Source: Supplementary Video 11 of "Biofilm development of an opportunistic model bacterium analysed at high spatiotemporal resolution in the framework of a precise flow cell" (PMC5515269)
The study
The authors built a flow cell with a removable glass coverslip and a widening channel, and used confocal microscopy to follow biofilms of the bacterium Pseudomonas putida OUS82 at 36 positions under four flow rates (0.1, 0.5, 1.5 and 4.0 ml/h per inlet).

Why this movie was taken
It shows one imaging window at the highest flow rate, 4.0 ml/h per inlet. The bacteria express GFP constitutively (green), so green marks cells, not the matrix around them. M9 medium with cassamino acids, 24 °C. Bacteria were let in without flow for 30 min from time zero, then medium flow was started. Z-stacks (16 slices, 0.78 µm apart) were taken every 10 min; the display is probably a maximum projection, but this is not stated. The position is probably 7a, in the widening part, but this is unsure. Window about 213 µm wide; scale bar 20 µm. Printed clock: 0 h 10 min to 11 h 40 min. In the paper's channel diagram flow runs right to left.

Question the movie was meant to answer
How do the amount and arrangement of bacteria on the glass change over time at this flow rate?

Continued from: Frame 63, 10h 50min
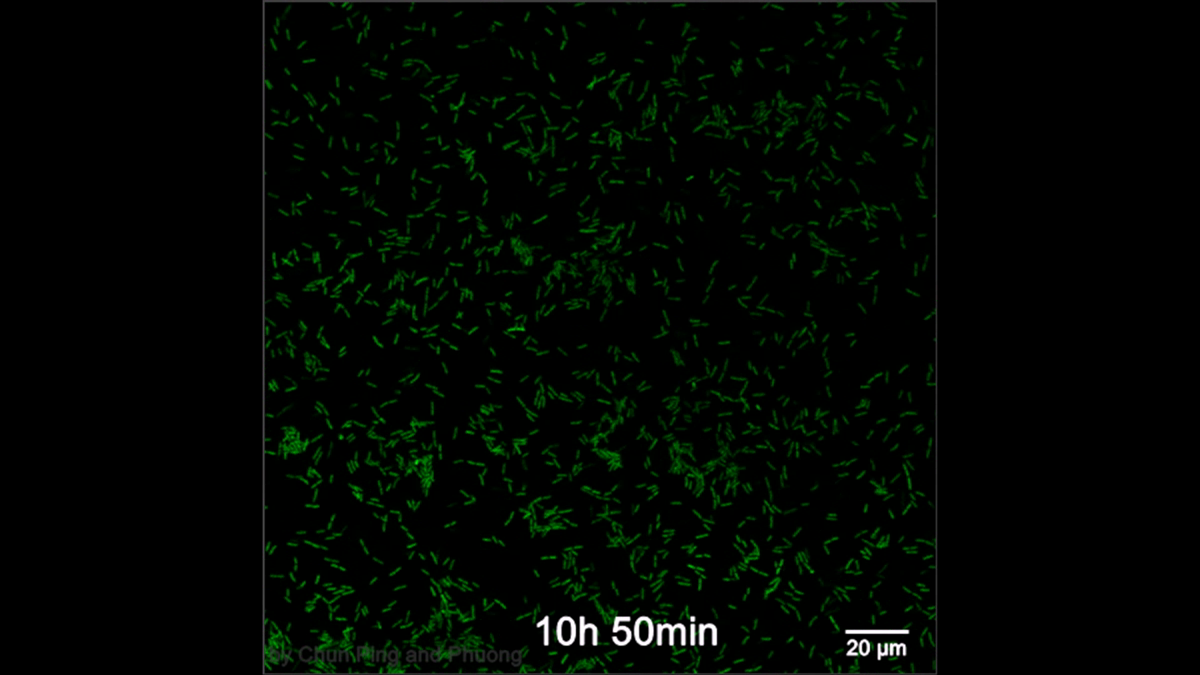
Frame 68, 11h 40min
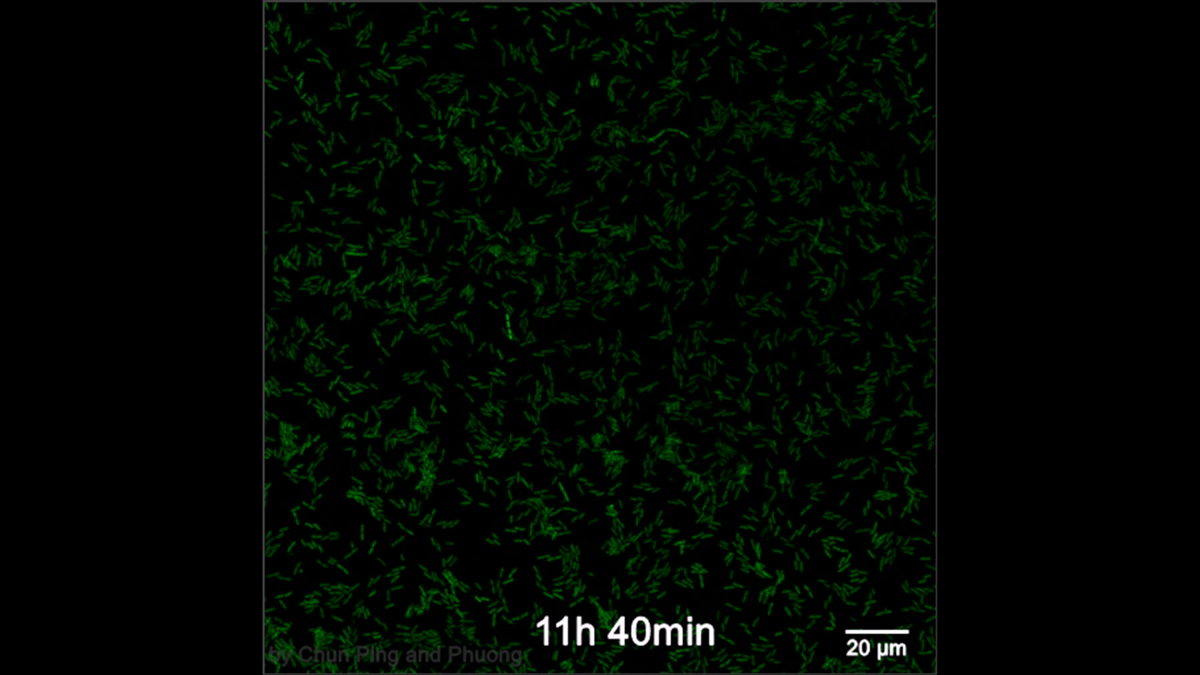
The remaining scatter is now regrowing: cell loss has nearly stopped, and the population refills the glass as a thin, mostly single-layered lawn. From 10h 50min nearly all established rods again keep their sites. Coverage rises by about half by 11h 10min, as single rods become side-by-side pairs and small parallel groups, then changes little. That is faster than the earlier doubling of about once an hour allows, so settlers must add to division in place: about ninety rods appear on empty glass by 11h 00min and about fifty in the next ten minutes, then only about ten per image. The two small clusters on the left still hold, but no thick colony re-forms.

Such prompt regrowth and reattachment argue against lasting starvation. Any release signal was probably brief. Cells also dim gradually, so bleaching, focus or lower GFP per cell could be involved, and brightness cannot measure biomass here.

A few cells are much longer, including a curved one of about 14 µm near the top; a straight one of similar length lay just above it ten minutes earlier, probably the same. They may be filaments or unseparated chains. A bright, beaded one left of centre swings about 90° after 11h 20min, so it was probably held at only one point.

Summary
*Pseudomonas putida* built a biofilm by attaching, dividing in place and recruiting settlers, then lost most of it. About a dozen cells held the glass at 10 min. Nine founders were dividing into compact microcolonies by 4h 00min, with early growth of about one doubling an hour, and two had merged by 6h 50min. From then, and sharply by 7h 40min, single cells settled between the colonies and divided, while the colonies spread mainly to one side, probably downstream. From 9h 50min to 10h 20min their biomass stretched, slid and broke into clumps. Settlers on the glass held until 10h 10min, then left too, about a fifth of sites emptying per ten minutes at first and almost half in the last ten. By 10h 50min the thick colonies were gone and few of the earlier settlers can have remained. Remaining cells and new settlers refilled the glass as a thin lawn, mostly by 11h 10min. Colonies slipped first, but clumps and single cells then let go together, so a shared loosening of LapA-mediated grip is likelier than drag alone; GFP cannot prove it.

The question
The movie answers this partly: clearly for arrangement on the glass, less so for amount. Cover rises from isolated cells (0h 10min) to separate colonies (6h 50min), then to large one-sided colonies among many settlers (9h 20min). It peaks near 10h 00min to 10h 10min at about a third of the glass, already hollowing, and falls to about an eighth by 10h 50min. An even, mostly single-layered scatter on nearly a fifth of the glass remains at 11h 40min. Total biomass is uncertain because a probable projection hides height, cells dim late, and material enters and leaves the window. One window cannot show that 4.0 ml/h causes this pattern. In the paper's companion movies, windows at 0.1, 0.5 and 1.5 ml/h also lose their biofilms, earlier and more completely, so high shear is not needed for collapse; faster supply of nutrients or oxygen may delay it.

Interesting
1. Settlement surges (6h 50min to 7h 40min) before any visible collapse. Colonies upstream may shed cells while still intact, although growth in the inlet tubing could supply them. The surge is clear, its source unknown. Mixing differently coloured founders and counting cells in inflow and effluent would test this.

2. Colonies begin to slide and tear while neighbouring settlers stay fixed (9h 50min to 10h 10min), but from 10h 20min the settlers leave as well, near and far from the clumps. A shared release signal may act first on weakly held or raised biomass, or drag may start the break-up and release follow. I am confident of the order, not the cause. A *lapG* mutant, a cyclic-di-GMP reporter, matrix staining and stepped flow would help separate these.

3. A few unusually long cells, one curved and about 14 µm, appear in the late lawn (11h 40min). They could reflect stress-blocked division or unseparated chains; one bright cell is beaded, which favours a chain. The lengths are clear, the cause a guess. Membrane and DNA stains, FtsZ imaging and lineage tracking would distinguish them.

